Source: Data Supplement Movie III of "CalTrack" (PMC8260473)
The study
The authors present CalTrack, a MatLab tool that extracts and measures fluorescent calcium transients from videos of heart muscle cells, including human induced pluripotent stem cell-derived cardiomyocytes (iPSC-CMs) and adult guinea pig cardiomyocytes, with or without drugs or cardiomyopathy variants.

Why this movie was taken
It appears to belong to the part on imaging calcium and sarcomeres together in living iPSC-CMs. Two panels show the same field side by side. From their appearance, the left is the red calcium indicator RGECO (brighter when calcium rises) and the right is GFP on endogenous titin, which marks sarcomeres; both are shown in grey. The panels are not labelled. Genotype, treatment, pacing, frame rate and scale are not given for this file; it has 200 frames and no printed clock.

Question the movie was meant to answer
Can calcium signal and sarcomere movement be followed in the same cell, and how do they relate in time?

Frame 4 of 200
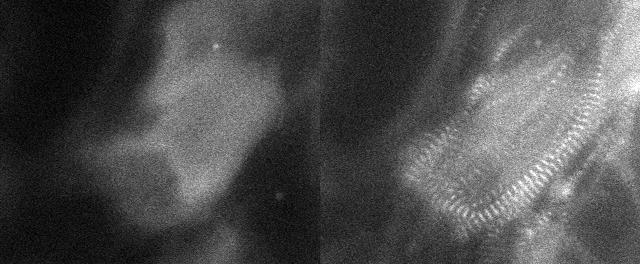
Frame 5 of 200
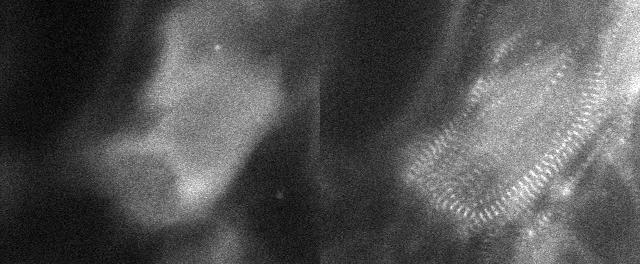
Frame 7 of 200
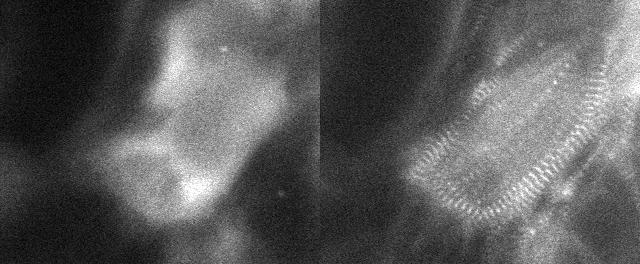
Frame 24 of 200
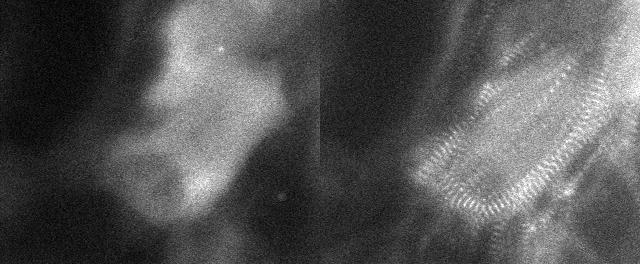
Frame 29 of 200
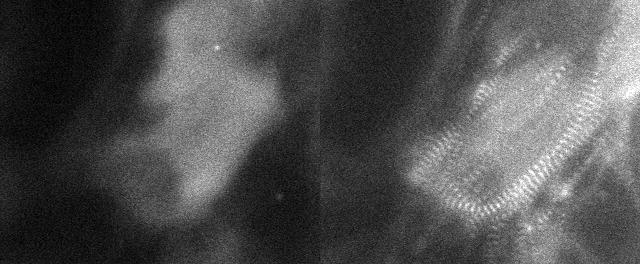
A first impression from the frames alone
The cell first translates with little net approach of its ends, so some segment may be stretched during systole. Seen: by about frame 12 (and around 63, 114, 165) the striped tip and the bright far-end spot have both shifted the same way by similar amounts, so the distance between them looks nearly unchanged by eye, although stripes at the striped end are already 10-20% closer. The ends only approach later, near frames 25, 75, 125 and 175, while calcium falls. Inference: if sarcomeres at one end shorten while overall length is nearly kept, a less striped middle or far segment may lengthen early and shorten late, or a neighbour may pull the whole cell. Which is true decides whether sarcomere shortening at one site represents the cell.

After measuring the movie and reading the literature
Part of a heart cell stretches while contracting
In one beating stem-cell-derived human heart cell, in all four beats filmed, sarcomeres at one end shorten by roughly 15-20% as calcium rises while others on two fibres are pulled about 8-20% longer, and most of the cell's end-to-end shortening comes later, as calcium falls.

A heart cell is usually pictured as shortening all over once calcium rises. One human stem-cell-derived cardiomyocyte, filmed through four paced beats, does not. Everything here is one cell; the cause was not tested, since force was not measured and no other movie of the paper labels sarcomeres. The file matches Supplemental Movie III, 1 Hz pacing, with four near-identical 50-frame beats.

The first reader saw the striped tip and a far bright spot shift together before approaching. In four of four beats that holds: at the calcium peak both have moved 12-14 pixels but their distance has fallen only 1.7-2.6%; it reaches 5.3-6.3% about 12-14 frames later, when calcium is at roughly half to two-thirds. Tip stripes had already closed 11-18%. The ends do approach slightly from the start.

The reader guessed something must be stretched. Following individual Z-bands, I find it is. On the lower-right myofibril, sarcomeres nearest the corner close by 15-23% while five adjacent intervals farther along open by 4-11%, then shorten; the core of that run is +8 to +12% in four of four beats. On the central fibril four beads spread by 20-23% in four of four beats, against under 2% noise. Bead contrast and brightness hold, so tilt or defocus is unlikely there; contrast drops in the right-middle segment, so that control is weaker. FFT gives a smaller stretch there. Beat-to-beat agreement of the full strain pattern is moderate (r 0.24-0.87), partly from band mislinks.

The likeliest cause is a tug-of-war: early, strong sarcomeres stretch weaker ones in series. This is inference. Calcium in the right-middle stretch is not later than in the shortening corner, but its amplitude is about half, in four of four beats; in the central fibril it is both later and smaller. Weak local calcium may thus be why those parts yield, though wide-field thickness and motion blur the comparison. Tissue beyond the cell also moves the far end outward early and inward late, so a neighbour probably contributes.

The paper does not report this. Online Figure XI, its figure for this experiment, is one averaged sarcomere trace. The phenomenon is known: hiPSC-CM sarcomeres overextend in a tug-of-war on gels, and about 20% of sarcomeres lengthen in adult mouse cells. What remains new is narrow: grouped early stretch, recurring in place, with calcium, in one connected cell. Practical lesson: one site, or the average, does not represent this cell.

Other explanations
1. Weaker or later calcium in the stretched parts: now the most serious contributor. Central bead fibril half-rise is k 4.39-5.09, 0.3-1.0 frame later than the corner, dF/F 0.46-0.52; right-middle segment not delayed versus the corner but about half the dF/F, 4/4 beats. About 40% that it contributes, 10% as main cause. This is a reason for weakness and is compatible with a tug-of-war. 
2. A neighbour or attached tissue pulls the far end: FOR, upper right edge and fibrils above it move +7 to +9 px right early and -2 to -4 px left late. About 60% that it contributes to the translation and upper stretch; 15% as main cause. It alone would not explain adjoining shortened and stretched sarcomeres, but cannot be excluded without an isolated cell. 
3. Tilt or focus: +20% needs about 34 degrees resting tilt (geometry, inference). Bead contrast 0.92-1.09, mean 0.97-1.05. Contrast in the right-middle segment does fall to 0.75-0.92, so this test is clean only for the beads. About 4%. 
4. Stripe slip: flow left a +5% residue in one place; bands, FFT and beads are separate measurements. But FFT gives +3 to +8% near (234,154) and only 0 to +5% at (222,165), smaller than band tracking. About 3%. 
5. Splice, display or bleaching: about 1%; smooth repeats, GFP fade about 4%.

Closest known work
Nearest: PMC13574337 (opened): hiPSC-CMs on patterned gels; sarcomeres in a tug-of-war often elongate well beyond rest during contraction while the whole fibril stays smooth; largely stochastic, rising with stiffness. Same cell type and phenomenon. Left as new: early stretch grouped over about 5 neighbouring sarcomeres, in the same region in 4/4 beats, with calcium recorded, in one unpatterned connected cell. That paper also allows static patterns, so recurrence alone is not a contradiction. 
PMC13307558 (opened): adult mouse myocytes, Z-lines plus local calcium; about 20% of sarcomeres lengthen, local calcium similar, stretched ones shorter at rest. Here calcium amplitude differs, and stretched ones on the right myofibril tend to be longer at rest, not significantly (Spearman 0.41, p 0.08, overlapping windows). 
PMC8523047 Sarc-Graph (opened): hiPSC-CM on glass with substantial individual shortening, low synchrony, little net deformation; no calcium in passages read. 
PMC6485312 SarcTrack (opened): tool; no regional stretch in passages read. 
PMC10355805 (not available): known only via a check. 
PMC8481238, PMC10357602 (abstracts only): early systolic lengthening at heart-wall scale, an analogy.

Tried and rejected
Optical flow alone rejected for strain (+5% residue after a cycle). FFT on the detached upper fragment hit its search limit (10.97 px) and one inner point was too noisy; both dropped. Cross-beat correlation of strain deviations was only 0.24-0.87, and at k=24 as low as 0.20; 2-4 of 23 bands failed closure per beat, so full determinism is not claimed, only recurrence of the stretched region. A short-at-rest rule for stretched sarcomeres was not supported. Calcium delay as cause of the right-middle stretch not supported, but calcium amplitude went against a purely mechanical account. Top-of-right-edge stretch not claimed. s001 and s002 carry no sarcomere label.

